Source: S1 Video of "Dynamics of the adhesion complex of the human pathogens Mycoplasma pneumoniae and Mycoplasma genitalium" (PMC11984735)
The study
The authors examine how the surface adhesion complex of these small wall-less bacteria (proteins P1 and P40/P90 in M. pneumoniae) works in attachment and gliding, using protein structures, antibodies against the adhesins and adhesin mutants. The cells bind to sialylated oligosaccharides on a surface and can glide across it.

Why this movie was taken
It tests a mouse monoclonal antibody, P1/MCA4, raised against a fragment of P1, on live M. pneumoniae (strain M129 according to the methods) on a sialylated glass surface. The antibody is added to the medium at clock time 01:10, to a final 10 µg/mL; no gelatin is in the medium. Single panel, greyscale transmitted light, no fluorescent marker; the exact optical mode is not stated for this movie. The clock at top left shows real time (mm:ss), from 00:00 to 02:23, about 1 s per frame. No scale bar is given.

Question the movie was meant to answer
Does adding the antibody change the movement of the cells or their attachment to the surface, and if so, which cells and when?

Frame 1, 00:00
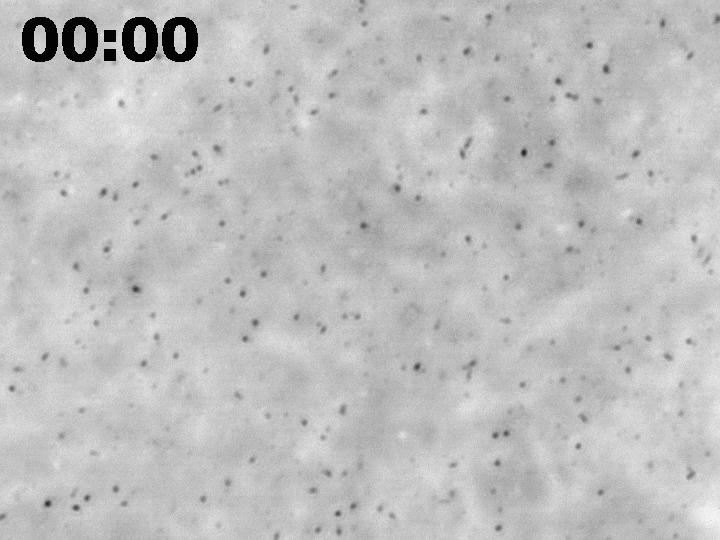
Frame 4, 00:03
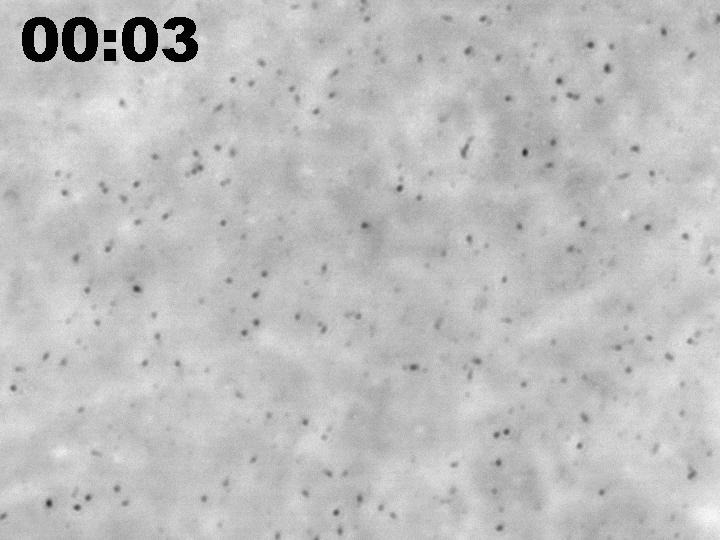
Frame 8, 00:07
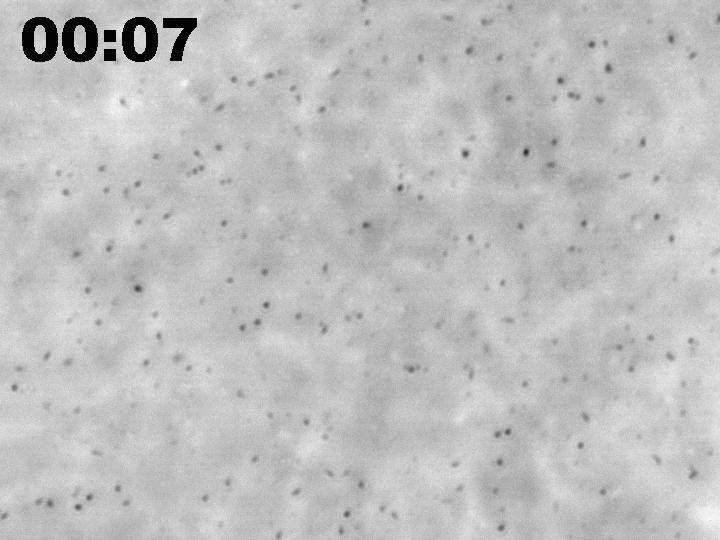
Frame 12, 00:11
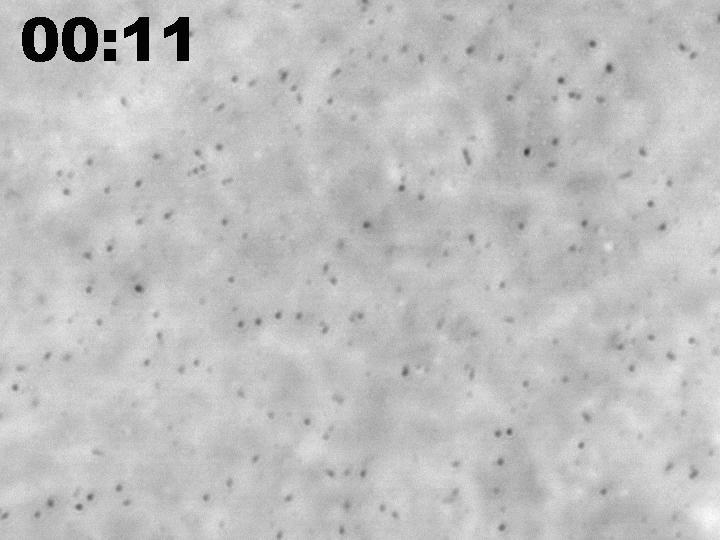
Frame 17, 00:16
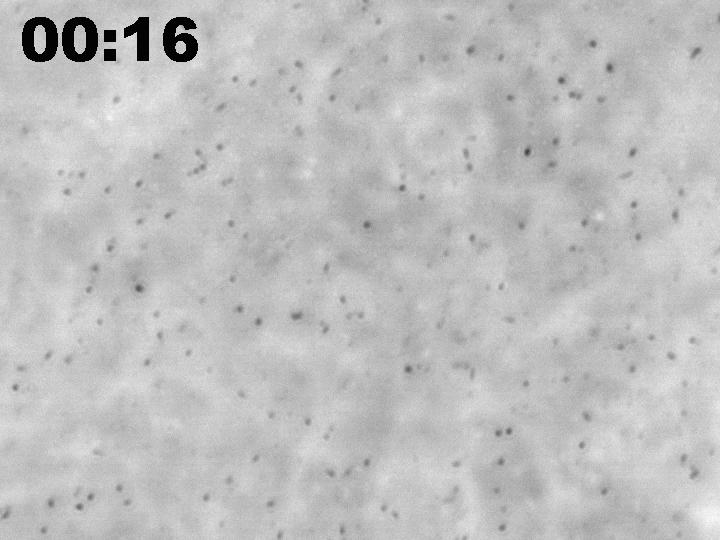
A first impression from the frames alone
A glider stops by itself about 36 s before antibody, stays parked, and is still attached at the end. Seen by linking sampled frames: this cell loops away from its partner from 00:00, passes between anchored neighbours at about 00:20-00:24, moves on until about 00:34, then holds one position to 02:23 apart from the shared stage drift. The notes describe it gliding but do not follow its stop or later survival. Inference: anchored and gliding are states that one cell can switch between, not two fixed cell types. Survival under P1/MCA4 may depend on the state at the moment of addition. If so, a cell whose complexes are known to work for gliding can enter a durable grip that the antibody does not undo within 73 s. This is one cell, so it is a lead and not a rule.

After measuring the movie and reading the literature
A gliding bacterium parks before antibody and stays
One gliding Mycoplasma cell stopped by itself about 36 seconds before a movement-blocking antibody was added and stayed attached to the end, as nearly all still cells did, so it shows that a cell can switch from gliding to parked but not that it has a special antibody-proof grip.

The tests that would decide the larger claim could not be run: only one clear glider was still parked at antibody addition, and no mock addition was filmed in this medium. What follows is one cell in one movie, with counts from the same field.

The observation holds. After drift correction the cell can be followed in every frame. It leaves an anchored partner, loops at about 3-5 px/s, pauses about 4 s, resumes, and stops at 00:34, 36 s before antibody. To 02:23 it deviates at most 1.3 px, as still as its anchored neighbours, on a site that was empty before. It is not a swap with a resident cell; such a pass-over does occur elsewhere and is visible.

The first half of the interpretation is supported for the field, not for every cell. Two other gliders parked and moved again before antibody, and by eye about 9 of 135 still cells began to move in the untreated minute, one after at least 56 s. The focal cell itself shows a stop; it never shows a return.

The second half, a durable grip that the antibody does not undo, is not supported as anything special. The cell survived, but so did 113 of 122 stationary tracks, against 2 of 12 moving ones that ended on anchored cells. Stationary tracks also outlast moving ones without antibody: 5-10 of 128-135 versus 6-8 of 17-22 end per 34 s. In the paper's PBS controls without gelatin the non-motile count stays level (69 to 74, my sums) while motile cells fall from 585 to 230. Mover loss in the 34 s after f62 (6 of 12) is no higher than baseline, so this movie alone does not separate antibody release from spontaneous release. Why the cell stopped, and whether damage or a sticky spot held it, is untested.

A side lead weakened on checking. Restarts were about 9 of 135 before and 0 of 134 after antibody, but in the last 34 s before it they were only 2 of 127 (p = 0.24), they were already falling, and 108 of the 134 later cells were long-stayers. It stays open, no more.

The other movies use gelatin, other sera and elongated cells and gave no usable test.

The source states that non-moving cells stay attached. The nearest opened paper, PMC8498583, reports that free sialyllactose releases gliding but not non-gliding cells. What remains is a single tracked example of a glider entering the retained state. Next test: mock addition versus P1/MCA4 in the same medium, a longer baseline, and the fate of recently parked cells.

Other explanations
(1) Track swap or pass-over: excluded for this cell by frame-by-frame tracking and the empty site; about 2%.
(2) Antibody caused the stop: excluded; stop at 00:34, antibody at 01:10.
(3) A special antibody-proof grip entered by gliders: not shown, n = 1, and not separable from ordinary retention seen without antibody; 5-10%.
(4) Damage, death or a sticky spot on the glass: not excluded, since this cell never moves again; about 10%. It would weaken the claim that this cell can switch back.
(5) Focus or drift: focus sharpens at about f70 and drift is shared; neither gives a stop at f35 stable to about 1 px.
(6) Contact with neighbours: the 4 s pause was about 16 px from an anchored cell, the final site about 30 px from the nearest; weak.

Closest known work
Nearest opened: PMC8498583 (searched passages). In M. pneumoniae M129, free sialyllactose slows, stops or releases gliding cells 'but did not release non-gliding cells'. Same state-dependent release, different agent. What is left as new: one tracked glider that parked before antibody and was retained.
PMC11984735 (source, opened): same movie, retention of non-moving cells stated; no single-cell switching in the passages read.
PMC4923136 (searched passages): summarises Seto 2005, anti-P1 monoclonals lower gliding speed and eventually remove gliding cells.
PMC4959525 (searched passages): cites the reduced speed.
PMC7560827 (searched passages): structures; antibody effect on gliding and binding cited.
Seto 2005, PMC1064011: tried, not in the open collection.
Radestock and Bredt 1977: recalled as describing resting periods; a lead from memory, not found by search.

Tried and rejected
First candidate near (112,317): a pass-over, dropped. Tracker events rejected or doubtful: track 28 and track 64's late 'park' (swaps), track 45's final park (onto an anchored cell; identity unclear), 32 (passing partner), 128 (edge spot), 98 (same mover as 64), 87 (small shift). Track 315 (settles about f65) and 311 (separates slowly) survive but are too late or slow to count as gliders parked well before antibody. Antibody-driven rise in mover loss: not seen in 34 s (6 of 12 versus 6-8 of 17-22). Restart effect against the late baseline: not significant. S3 park search: no usable control; S2 and S4 not measured for parking.

